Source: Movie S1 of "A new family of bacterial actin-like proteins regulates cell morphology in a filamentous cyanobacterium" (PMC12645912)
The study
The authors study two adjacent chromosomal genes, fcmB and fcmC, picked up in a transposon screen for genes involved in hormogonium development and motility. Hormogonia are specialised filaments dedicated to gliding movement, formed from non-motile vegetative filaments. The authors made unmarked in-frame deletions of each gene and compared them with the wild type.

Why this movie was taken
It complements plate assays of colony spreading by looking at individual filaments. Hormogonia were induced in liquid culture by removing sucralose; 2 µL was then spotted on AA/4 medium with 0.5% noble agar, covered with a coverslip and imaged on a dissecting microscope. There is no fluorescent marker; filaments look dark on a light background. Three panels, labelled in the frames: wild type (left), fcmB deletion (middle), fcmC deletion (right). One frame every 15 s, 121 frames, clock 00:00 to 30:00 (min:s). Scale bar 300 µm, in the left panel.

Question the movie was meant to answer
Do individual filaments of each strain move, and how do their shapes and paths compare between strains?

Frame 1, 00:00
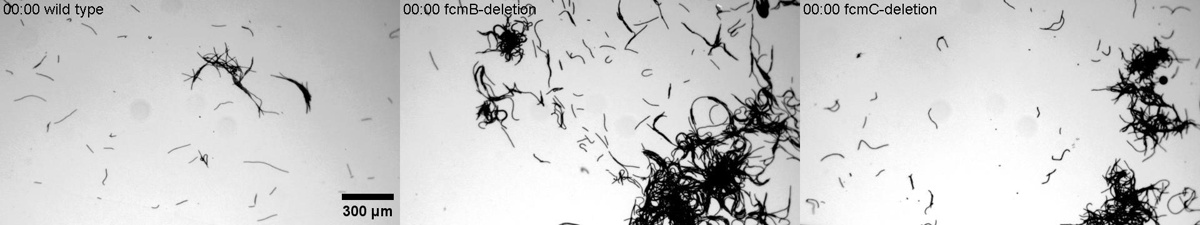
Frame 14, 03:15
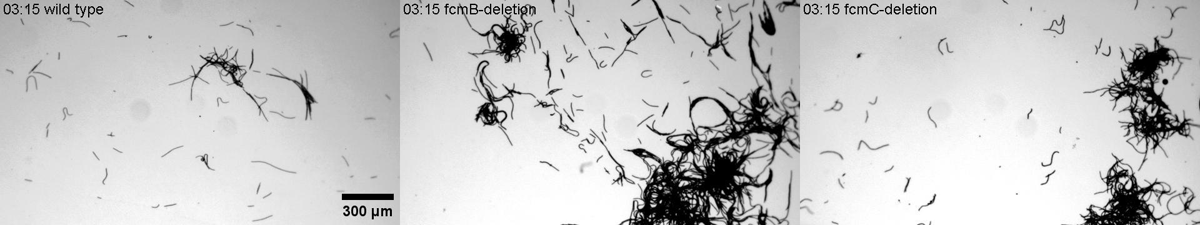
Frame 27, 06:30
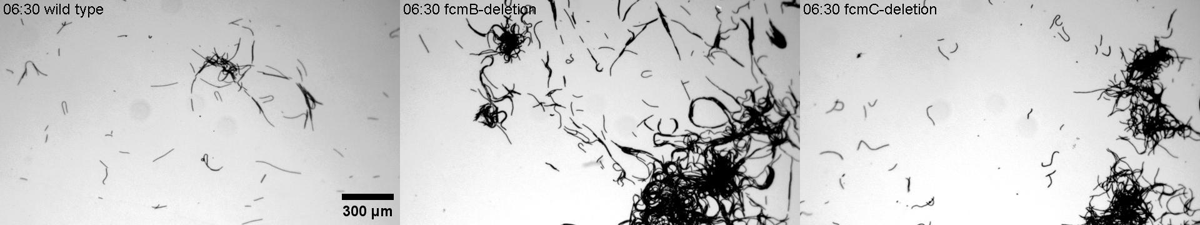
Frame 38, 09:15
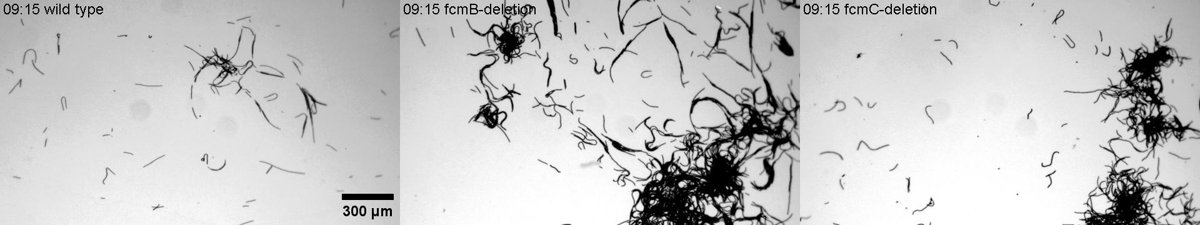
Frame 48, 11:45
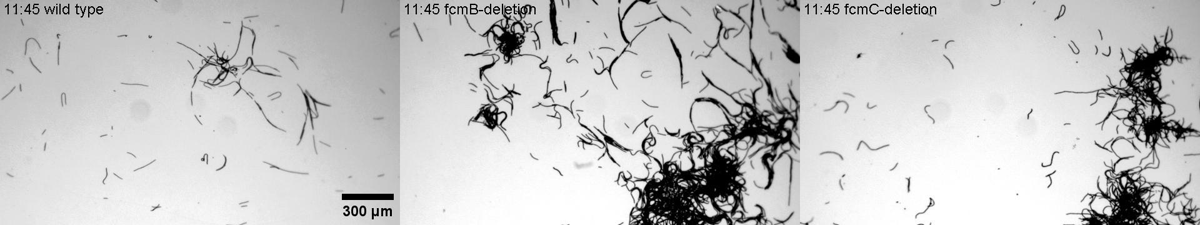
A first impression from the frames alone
The dense stretch of the loop appears to circulate one way, then return the other way, at about the time the loop first opens. Seen: the dense stretch lies over the top at 00:00-01:30, shifts to the upper left by 02:30-03:15 and to the left wall by 04:15-06:30. It then goes back up the left side to the top by 08:30-11:45 and on to the right side by about 13:00. The turnaround, about 06:30-07:30, coincides with the lower-left wall thinning and opening. The notes reported the later passage but not the earlier opposite one. Inference: filaments in a packet may reverse nearly together, through contact or a shared mechanical cue such as a stalled leading end; the loss of supply to the lower-left wall would follow. Exchange of filaments between packets could mimic a reversal.

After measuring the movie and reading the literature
One filament bundle turns back inside a loop
In one loop of gliding filaments from a mutant cyanobacterium, a single dense bundle slid one way, stalled for about a minute and went back, just after the strand joining that corner of the loop to the main tangle came away.

This rests on one packet in one loop. Whether the same filaments turned, and why, could not be tested without labels or a second movie.

Hormogonia glide along their long axis and can switch direction. In the fcmB-deletion panel many share a nearly closed loop, about 220 µm across, beside the tangle. The first reader thought its dense part went round one way and then came back. The pixels agree, with earlier timing.

A kymograph along the loop shows two-way traffic. Where streams overlap the loop looks dark, so a dark patch alone proves nothing; the later passage to the right side is partly such overlap. The left wall is different. A packet 60-80 µm long arrives counterclockwise, stalls and retraces. Its leading edge is furthest at frames 25-26 and its trailing edge is flat over frames 22-26. A thinner edge ahead also retreats, but its approach is confused by the bottom strand.

Could two packets have passed? A model of two steady streams fails (residual 0.53); one break lowers it to 0.30, best at frame 24, while synthetic data without reversal gain little. Across the turn, counterclockwise material drops from 126 to 25 and clockwise rises from 68 to 175. The fit is imperfect: gap-matched controls without a turn change by up to about 30. Clockwise filaments were already arriving, though too few for the return packet.

The strand linking the lower-left corner to the tangle detaches at frames 21-22, the packet turns at frames 22-26, and the wall opens at frame 31. The opening thus follows the turn. This order suggests that a lost track prompted the turn, but a single event cannot establish cause. A weaker break at frame 24 in the right arm leaves a loop-wide cue possible.

Isolated filaments seldom reverse: 2 of 38 tracks in this strain, 3 of 88 overall. The tracker was tested on time-folded frames and found 28 of 31 imposed reversals in this strain, so the low count is not blindness. Crowded filaments were not sampled. Neighbours may signal by contact, or each may answer the same dead end; the movie cannot tell.

The source paper uses the movie for path shape and for speed and displacement of five filaments per strain; nothing in the passages and Fig. S2 examined reports this. Lone filaments reversing at track ends are known (PMC12286601), and reversals were rarely seen inside dense Pseudanabaena clusters (PMC8365994). What remains is one packet turning back in a hormogonium loop: a modest extension, with no evidence that fcmB matters.

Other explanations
1. Two packets passing. For: two-way traffic is plain and explains the dark diamonds of the right arm. Against: the no-reversal fit fails at the left wall; clockwise material there at frame 23 is 0.6-4.2, against a peak of 10.7 at frame 28; counterclockwise falls from 7.7 to at most 1.2. 10% as the whole explanation, likely a minor part.
2. Return packet made of new arrivals. For: clockwise arrivals in frames 8-25; darkness in the loop rises; debris touches the bottom strand from frame 28. Against: both edges of a packet of similar length stall and retrace; the strand was already detached by frame 22. 10%.
3. A real reversal, each filament answering the same lost track on its own, without signalling. Known for lone filaments elsewhere. Filaments lying side by side would then turn together anyway. About as likely as contact coupling; this movie cannot separate them.
4. Elastic recoil or dragging. For: the lower-left corner tightens. Against: steady return at gliding speed for about 16 frames, more than 20 px, with loop shape nearly kept. 5%.
5. A loop-wide or global cue. For: a weaker break, also at frame 24, in the overlapping right arm (0.53 to 0.44). Against: constant background and no stage jump; isolated-filament reversals were at frames 33-63, not 24. 5%, not dismissed.

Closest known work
Nearest: PMC8365994 (opened by passages), Pseudanabaena bundles and rotating clusters. Same: grouped gliding; exceptional change of rotation after a large perturbation by a merging cluster. Differs: individual reversals were rarely seen inside dense clusters; no packet turning back without a merger.
PMC12286601 (opened by passages), Fluctiforma: lone filaments reverse at track ends, model with mechano-sensing. Same: reversal at the end of a track. Differs: single filaments; on circular tracks they did not readily reverse.
What is left as new: one packet in a hormogonium loop turning within about a minute, just after a strand detached.
PMC10581220 (opened by passages): Leptolyngbya comets and rotating disks; no bundle reversal in those passages.
PMC11578882 (opened by passages): bundles and networks; filaments meander rather than stay in loops.
PMC12288463 (opened by passages): HmpF moves to the new leading pole in Nostoc punctiforme reversals.
PMC4561352 (opened by passages): group-coordinated Oscillatoria; no packet reversal found.
PMC3459850 and PMC10803039 (not opened, search result): Myxococcus reversals triggered by contact or mechanics, a lead only.

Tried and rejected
Pure counter-traffic: rejected for the left wall by fit, synthetic and in-movie controls. Third edge first read as turning at frames 26-27; measured at frames 23-25 with a confused approach, so dropped. Second turn at frames 45-50: 0.335 to 0.265 only, not claimed. Bottom strand: best break at frame 38, the edge of the scan, 0.71 to 0.60, not useful. Whole-arc centre of darkness mixes packets. Filament counting: saturated. Visual search of other bundles on one sheet: no clear second packet reversal, not exhaustive. A check failed on a code error and was rerun as a check.

